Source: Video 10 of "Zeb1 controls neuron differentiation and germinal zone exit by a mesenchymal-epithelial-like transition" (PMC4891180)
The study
The authors ask how the transcription factor Zeb1, known for its role in epithelial polarity, affects the differentiation, polarity, adhesion and migration of developing mouse cerebellar granule neurons (CGNs) and their progenitors.

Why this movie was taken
It is one of a set comparing cell contacts in control cells, cells over-expressing Zeb1, and Zeb1 over-expressing cells also given one candidate gene. Here the cells over-express Zeb1 together with the polarity protein Pard6a. Cells purified from postnatal day 7 mouse cerebellum were nucleofected with expression plasmids and plated as a dissociated culture on poly-L-ornithine. Green is JAM-C-pHluorin, a tagged adhesion receptor used to show adhesions; red is H2B-mCherry, marking nuclei. Single panel, live imaging, 46 frames. The printed clock (hours:minutes:seconds) runs from 00:28:26 to 01:58:22, so about 2 min per frame if evenly spaced. Scale bar 10 µm.

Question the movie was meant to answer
In cells expressing both Zeb1 and Pard6a, where is the JAM-C signal, what contacts do the cells have with one another, and how do these change over time?

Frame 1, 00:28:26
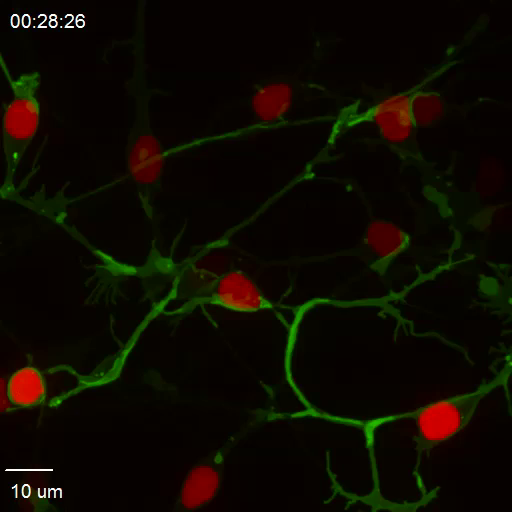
Granule neuron progenitors normally divide in the outer layer of the young cerebellum, then leave the cycle, extend axons, and migrate inward along glia. From other work, JAM-C helps them adhere in their new setting, and Pard-complex proteins promote its delivery to the surface. Zeb1 represses polarity genes and holds progenitors in an immature, weakly adhesive state, so adding Pard6a asks whether one missing polarity component can restore contacts despite excess Zeb1. Because pHluorin is quenched in acidic compartments, the JAM-C signal mostly reports receptor at the surface.

These cells already have neuron-like form: H2B-mCherry marks compact, mostly well-separated nuclei, while processes tens of micrometres long branch and end in splayed, filopodia-rich tips resembling growth cones. JAM-C is strongest along some shafts, at branch points and where processes meet or run together, and several cell bodies carry only a thin rim or a cap at one pole. One neighbouring pair has a JAM-C-rich border between its nuclei, a candidate soma–soma adhesion. Most apparent contacts therefore involve neurites. Where labelled processes overlap, doubled membrane could also raise the signal, so true adhesion is better judged by whether these sites persist as the cells move.

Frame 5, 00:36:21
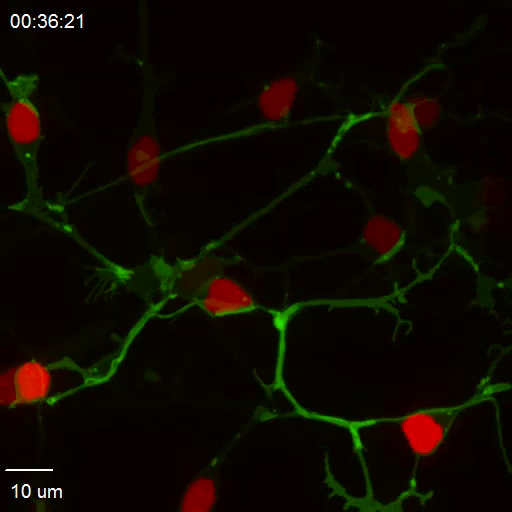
The network of neurites is pulling tight without coming apart, which suggests that its JAM-C-rich junctions bear load. The process that arced between two cells has shifted a few micrometres toward the central soma and become straight segments meeting at corners. Where two fine strands from that soma reached it, they have drawn into a single link within about four minutes, and JAM-C now forms a bright knot there. Zippering adhesion under actomyosin tension could explain this, although bunched membrane would also brighten the knot. A second corner has appeared where a faint process touches the shaft, probably another anchor point.

Elsewhere, a long thin side branch withdrew within the first two minutes, so unanchored tips remain labile. Several nuclei have shifted by a few micrometres, and one in the candidate soma–soma pair has elongated as it moved, yet the JAM-C border between that pair persists. This strengthens the case for true adhesion there.

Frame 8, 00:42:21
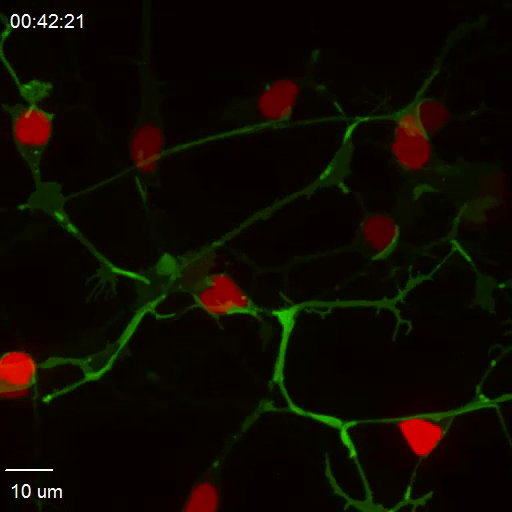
The neurites are now reshaping to move cytoplasm and nuclei while most of their contacts hold. Below the upper-left cell, a branch point has become a rounded swelling, mostly in the last two minutes, as the nucleus rounded and shifted a micrometre or two. A bulge on the long diagonal process has also grown. In migrating granule neurons, dilations like these form in the leading process before the nucleus advances, but neither is shown here to draw a nucleus in.

JAM-C at the far end of the upper-left cell's process has spread from a compact patch into a seam roughly 7 µm long against the dim central body, as if the adhesion were lengthening. In the soma–soma pair, the elongated nucleus has moved a few micrometres and its leading part has rounded, yet the JAM-C border persists, further supporting adhesion. The arc's knot has broadened into a triangular anchor. In contrast, the fine strand joining the central soma to the lower-left shaft has thinned and probably parted, leaving a hooked stub, so weak links can fail.

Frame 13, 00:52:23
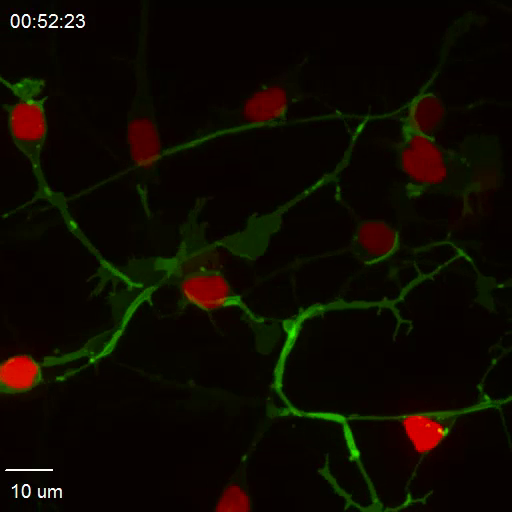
The cells are moving nuclei and cytoplasm in short bursts while JAM-C contacts shift with them. In the soma–soma pair, one nucleus has slid about 5 µm past its neighbour, and its elongated rear has drawn in. JAM-C remains in the gap, so this contact is probably remodelled rather than lost, although the crescent now lining the neighbour's free side could be that cell's own rim. The lowest cell's nucleus has moved about 6 µm sideways, fastest between 48 and 50 minutes, while its thin process pivoted about its contact with the arc. Nuclear stepping of this kind usually involves actomyosin and microtubule motors.

The earlier swellings now look transient: the upper-left one collapsed within four minutes without its nucleus entering. The diagonal one deflated as a sheet-like swelling grew nearer the central cell, perhaps by cytoplasmic flow or local actin protrusion.

The JAM-C seam has dimmed by about a third while keeping most of its length, so that adhesion is no longer growing. As the central nucleus moved away, the arc's triangular anchor relaxed into a smooth bend, leaving the link longer and faint near the arc. In the last two minutes the lower-right cell acquired its first JAM-C-bright granules beside the nucleus, possibly blebs or neutral vesicles in a stressed cell.

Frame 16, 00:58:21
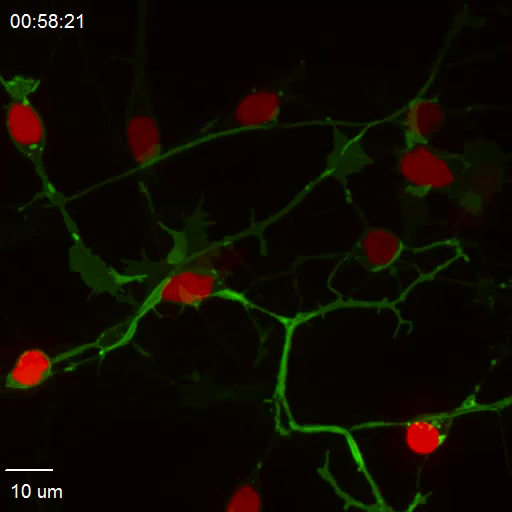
Neighbouring cells are being drawn into closer contact as their nuclei advance, while the lower-right cell begins to round up. The central nucleus has moved about 4 µm to lie against the lower-left shaft, mostly after 54 minutes, while the lower-left cell's nucleus has advanced about 2.5 µm toward it along its own process. Behind the central soma, the link to the arc has straightened and regained JAM-C, and the arc's corner is sharp again. The earlier relaxation and faint link were therefore temporary; the contact probably still bears tension.

The lower-right cell's triangular nucleus has become round and about 15% smaller in outline, JAM-C granules are accumulating beside it, and its thin side processes are fading or beading. This is probably injury or the onset of death rather than migration, and it threatens the neurite junction this cell shares with the arc.

A fine looping process now joins the arc to the cell above it, whose JAM-C rim also runs into an arc branch. Lower on the arc, the shaft has partly split into two strands, so its strong signal came at least partly from bundled neurites.

Sheet-like swellings remain transient: one on the diagonal collapsed into spikes as another grew farther out, and a new one formed on the upper-left process. All are dim, probably actin-driven protrusions, while JAM-C stays concentrated at that process's tip. The soma–soma contact persists.

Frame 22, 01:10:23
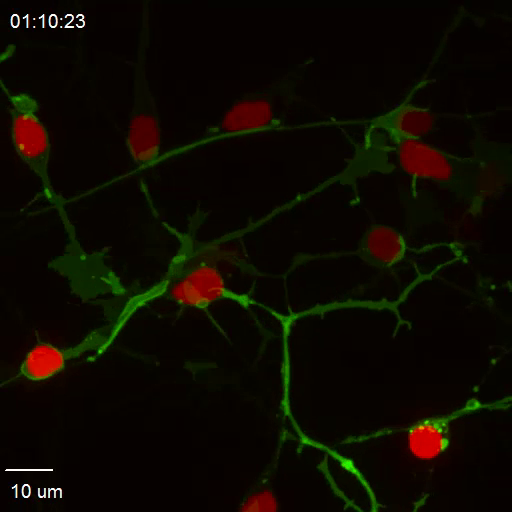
The cells are trading contacts: main neurite junctions hold while weaker ones yield. The arc's lower corner gave way within the first two minutes, just after the lower-right cell rounded up. Its two strands re-bundled, and it now runs diagonally, while the lower-right cell's process, which had met the arc there, is beaded and recedes to a nearly free end. The junction probably failed because that cell is degenerating: JAM-C granules keep accumulating around its compact, motionless nucleus. The looping process to the arc is also no longer visible, so that link was brief.

The upper-left sheet has persisted and widened, so not all such swellings collapse within minutes. Its JAM-C-rich tip drew back onto it after 01:06 as its nucleus advanced about 3 µm, a pairing that fits leading-process dilation before nuclear movement. The lower-left nucleus advanced similarly, whereas the central one stretched, then rounded and withdrew about 2 µm from the shaft. The top cell's nucleus moved about 3 µm along the long upper neurite and now lies flat against it, a soma–neurite contact.

The soma–soma pair's nuclei have drawn nearly 3 µm closer with JAM-C still between them. The diagonal sheet has advanced toward this pair, meeting a JAM-C-rich hooked process, a possible new contact.

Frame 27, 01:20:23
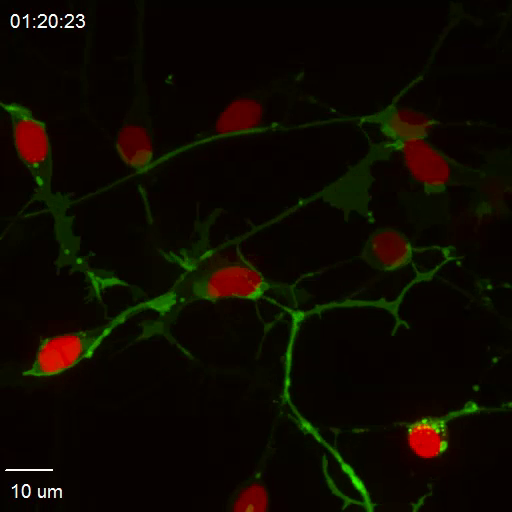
The central cell has reversed direction. Its nucleus has travelled about 7 µm toward the arc, fastest between 01:16 and 01:18, stretching as it went. The link ahead of it shortened and thinned while JAM-C gathered at the front of the soma, which fits translocation along an attached neurite. The arc's corner also shifted 2–3 µm ahead of the soma, so simple pulling on this anchor does not explain the whole movement. JAM-C stays along the shaft behind, showing that neurite contacts can outlast nuclear departure. The lower-left nucleus follows by nearly 4 µm, about half of it in the last two minutes, elongating with a pointed, JAM-C-rich rear. The earlier convergence of these two nuclei was therefore temporary.

The upper-left sheet has shrunk to a spiky, JAM-C-rich tip, while the process widens nearer a nucleus that barely advanced; this weakens its proposed link to nuclear movement. The soma–soma pair stays tightly apposed with JAM-C between the cells. The diagonal sheet has largely drawn back from them, leaving only a narrow extension at the possible contact.

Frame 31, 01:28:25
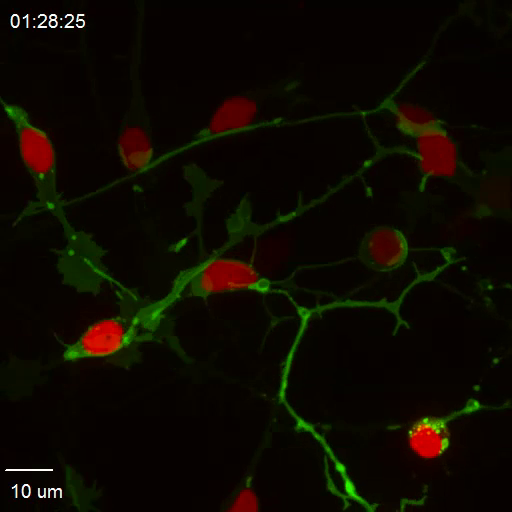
The lower-left cell is translocating along its leading process, so it and the central cell converge again. Its nucleus advanced nearly 10 µm, continuing throughout, while its pointed JAM-C-rich rear lagged until the last two minutes, then shortened into a thick knob. Late rear contraction after adhesion release is probable. The central nucleus paused, then slipped back slightly. JAM-C persists along the shaft between them, so neurite contact is kept as the somata approach.

The upper-left cell's dilation moved outward along its process, leaving a thinner stretch behind. Ahead, its JAM-C-rich tip straightened toward the lower-left shaft and now meets a new sheet there, a possible contact. The diagonal sheet also shifted, away from the soma pair. Such travelling dilations resemble the actin waves known in other neurons.

The diagonal's tip now runs as a JAM-C-lined strand onto the pair's lower cell: either a maintained contact or that cell's own neurite. That nucleus moved about 3 µm and became blockier, with JAM-C still between the pair.

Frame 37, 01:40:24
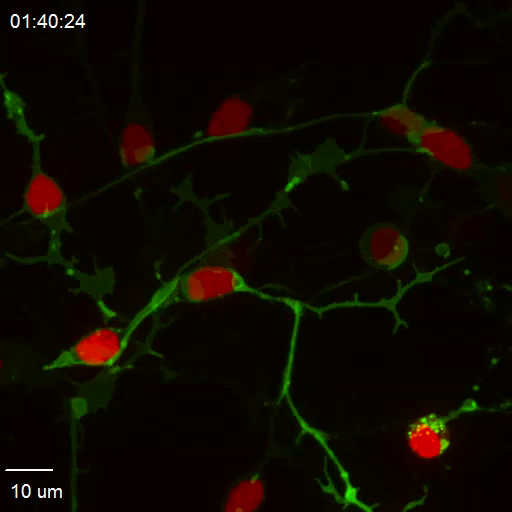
The cells are still moving nuclei along attached neurites, swapping weak contacts while the main ones hold. The upper-left nucleus advanced nearly 10 µm, about half of it between 01:30 and 01:32. Its dilation had by then travelled some 20 µm ahead, whereas the dilation that precedes somal movement in granule neurons lies at the base of the leading process [PMC4289176]. The travelling swelling is therefore more like an actin wave, and any role in preparing the path is a guess. The cell's JAM-C-rich trailing swelling stayed behind on a thinned process, as in earlier work where somata pass JAM-C plaques that then gather in the trailing process [PMC4289176]. Its leading JAM-C strip lost the shaft and now lies 2–3 µm from the lower-left nucleus, a close approach rather than a proven contact.

The lower-left nucleus slipped back about 2 µm and its rear re-extended, so its contraction was not final. The central nucleus withdrew about 4 µm from the arc, lengthening the link while the corner followed, consistent with tension.

A growth-cone-like sheet trailing a straight shaft climbed nearly 20 µm to the lower-left cell, a possible new contact. The round cell's link to the arc broke after 01:36, leaving a JAM-C ring and a rounded soma with little visible process. The soma pair turned and its nuclei separated slightly, yet JAM-C and the diagonal's strand persist.

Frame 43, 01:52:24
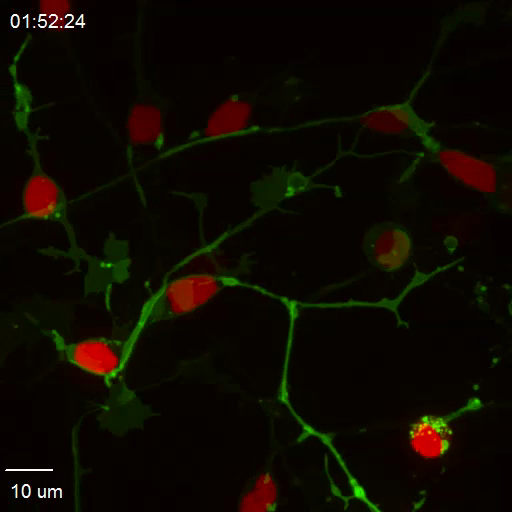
The cells are separating their somata while keeping JAM-C-rich membrane bridges. In the soma pair, one nucleus moved about 6 µm away, with a marked step between 01:48 and 01:50, and elongated; its neighbour shifted about 3 µm the opposite way, mostly earlier, so their centres went from 10 to 20 µm apart. The connection drew out into a JAM-C-lined bridge, either stretched adhesion or partly one cell's own trailing process; the tight border was temporary but a link has survived. The diagonal's strand still reaches this bridge although its sheet fell back more than 10 µm, mostly after 01:48. Another upper cell's nucleus moved nearly 5 µm away from the long neurite it had crossed, trailing a JAM-C-rich stub.

The central nucleus withdrew another 4 µm from the arc, toward the lower-left cell, stretching JAM-C along the link. This time the corner barely followed, so the anchor holds while the link extends.

The upper-left nucleus has stalled even as a broad sheet spreads ahead, showing that the two can uncouple. As the lower-left soma slid away and the strip shortened, their gap widened from under 3 µm to about 7 µm, so any contact there was not kept. The climbing growth-cone-like sheet turned and broadened beneath that soma, near its JAM-C-rich end; adhesion there remains uncertain.

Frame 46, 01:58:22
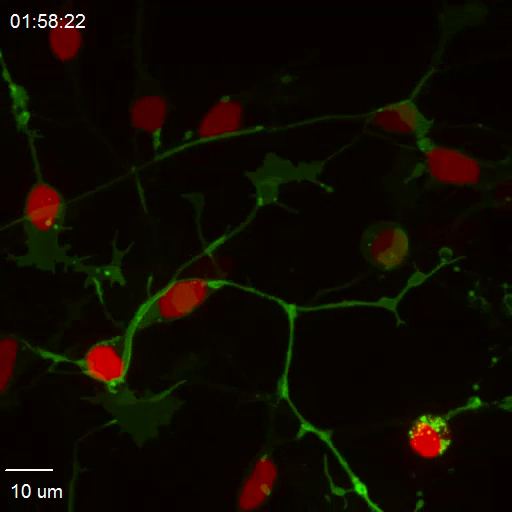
The soma pair is drawing back together, so the stretched connection is reversible and probably under tension. The two nuclei approached by about 5 µm, and JAM-C stayed concentrated in the shortened bridge. The previous separation was therefore partly temporary, although the diagonal's strand to this pair has faded.

The lower-left and central nuclei each moved about 2 µm, bringing them nearly 3 µm closer along their JAM-C-rich shaft, while the arc's anchor held. Behind the lower-left soma, the hooked rear straightened into a strand pointing toward a newly arrived nucleus, a candidate contact. Beneath it, the growth-cone-like sheet widened and extended a JAM-C-lined spike, remaining beside the soma without proving adhesion.

The upper-left cell's distal sheet collapsed after 01:56 as a broader one formed directly ahead of its soma; its nucleus advanced only about 2 µm.

Overall, JAM-C favours neurites, their junctions and one enduring soma connection. Durable adhesion coexists with motility here, but attributing it to Pard6a requires the Zeb1-only comparison.

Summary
These granule neurons stay attached through neurites while their nuclei move along them in bursts, forward and back, as expected of actomyosin and microtubule motors, which are not visible here. At 00:28 JAM-C already lined shafts, branch points and one soma–soma border. By 00:36 the arc had tightened into corners. From 00:52 the lower-right cell accumulated JAM-C granules and by 00:58 its nucleus had rounded and shrunk; the arc's lower corner then gave way by 01:00 while its upper anchor held. The central nucleus advanced, reversed around 01:16–01:18, then withdrew along the same JAM-C-rich shaft. The lower-left nucleus advanced nearly 10 µm from 01:20 to 01:28. These two nuclei ended about 20 µm apart, having started nearly 50 µm apart. The upper-left nucleus also advanced nearly 10 µm from 01:28 to 01:40, and the top cell moved about 11 µm over the movie, sliding along the long upper neurite. The soma pair slid past each other, closed up, stretched a bridge by 01:52 (nuclei 20 µm apart) and partly re-closed by 01:58 (15 µm). Fine links broke and sheets formed and collapsed throughout, so strong junctions persisted while weak ones turned over.

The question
The movie answers this partly. JAM-C lies mainly along neurite shafts, at branch points and corners, on process tips, and as caps or rims on some somata. Most contacts involve neurites: the central cell's link to the arc and the shaft beside the lower-left soma last throughout, though remodelled (00:28, 01:10, 01:58). One soma–soma connection also endures, changing from a border (00:28) to close apposition (01:10) to a bridge (01:40, 01:58), although part of the bridge could be one cell's own process. Thin links and growth-cone meetings are brief or uncertain, and the lower-right and round cells lose contacts with the arc. Bundled or overlapping membrane can mimic JAM-C enrichment, and ownership of several processes is unclear. In the companion Zeb1-only movie (Video 9), with a similar number of nuclei, JAM-C-positive membrane covers about a quarter of the area seen here and its largest continuous stretch is about seven times smaller, though a soma pair there also shares a JAM-C border. The control (Video 8) has long JAM-C-lined neurites and a cluster of somata. This agrees with restored contacts, but it is one field per condition with unmatched times, expression and display, so it cannot prove that Pard6a restored adhesion.

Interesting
1. The lower-right cell gains JAM-C granules at 00:52, rounds and condenses its nucleus by 00:58 (outline about 15% smaller), then holds still while granules accumulate and its processes bead (01:10, 01:40, 01:58). It is probably dying or badly stressed, and its failure probably released the arc's lower corner; the granules could be neutral-pH vesicles or surface blebs. I am moderately sure. Annexin V or a caspase reporter, plus brief acid washing to quench surface pHluorin, would test this.

2. JAM-C-poor sheets form along neurites, travel and collapse, while bright JAM-C stays at tips or shafts. The upper-left one moves outward, away from its soma, like actin waves in other neurons that widen the neurite [PMC4805541]; it runs too far ahead to be the dilation at the base of the leading process [PMC4289176]. The sheets are clear, but their link to nuclear movement is weak. Imaging LifeAct and a membrane marker, with Arp2/3 inhibition, would test it.

3. The soma pair's bridge lengthens and shortens, as if JAM-C contacts were elastic tethers. Tension is plausible but unmeasured, and independent nuclear movement could look the same. Laser-cutting the bridge and measuring recoil, with and without blebbistatin, would distinguish them.

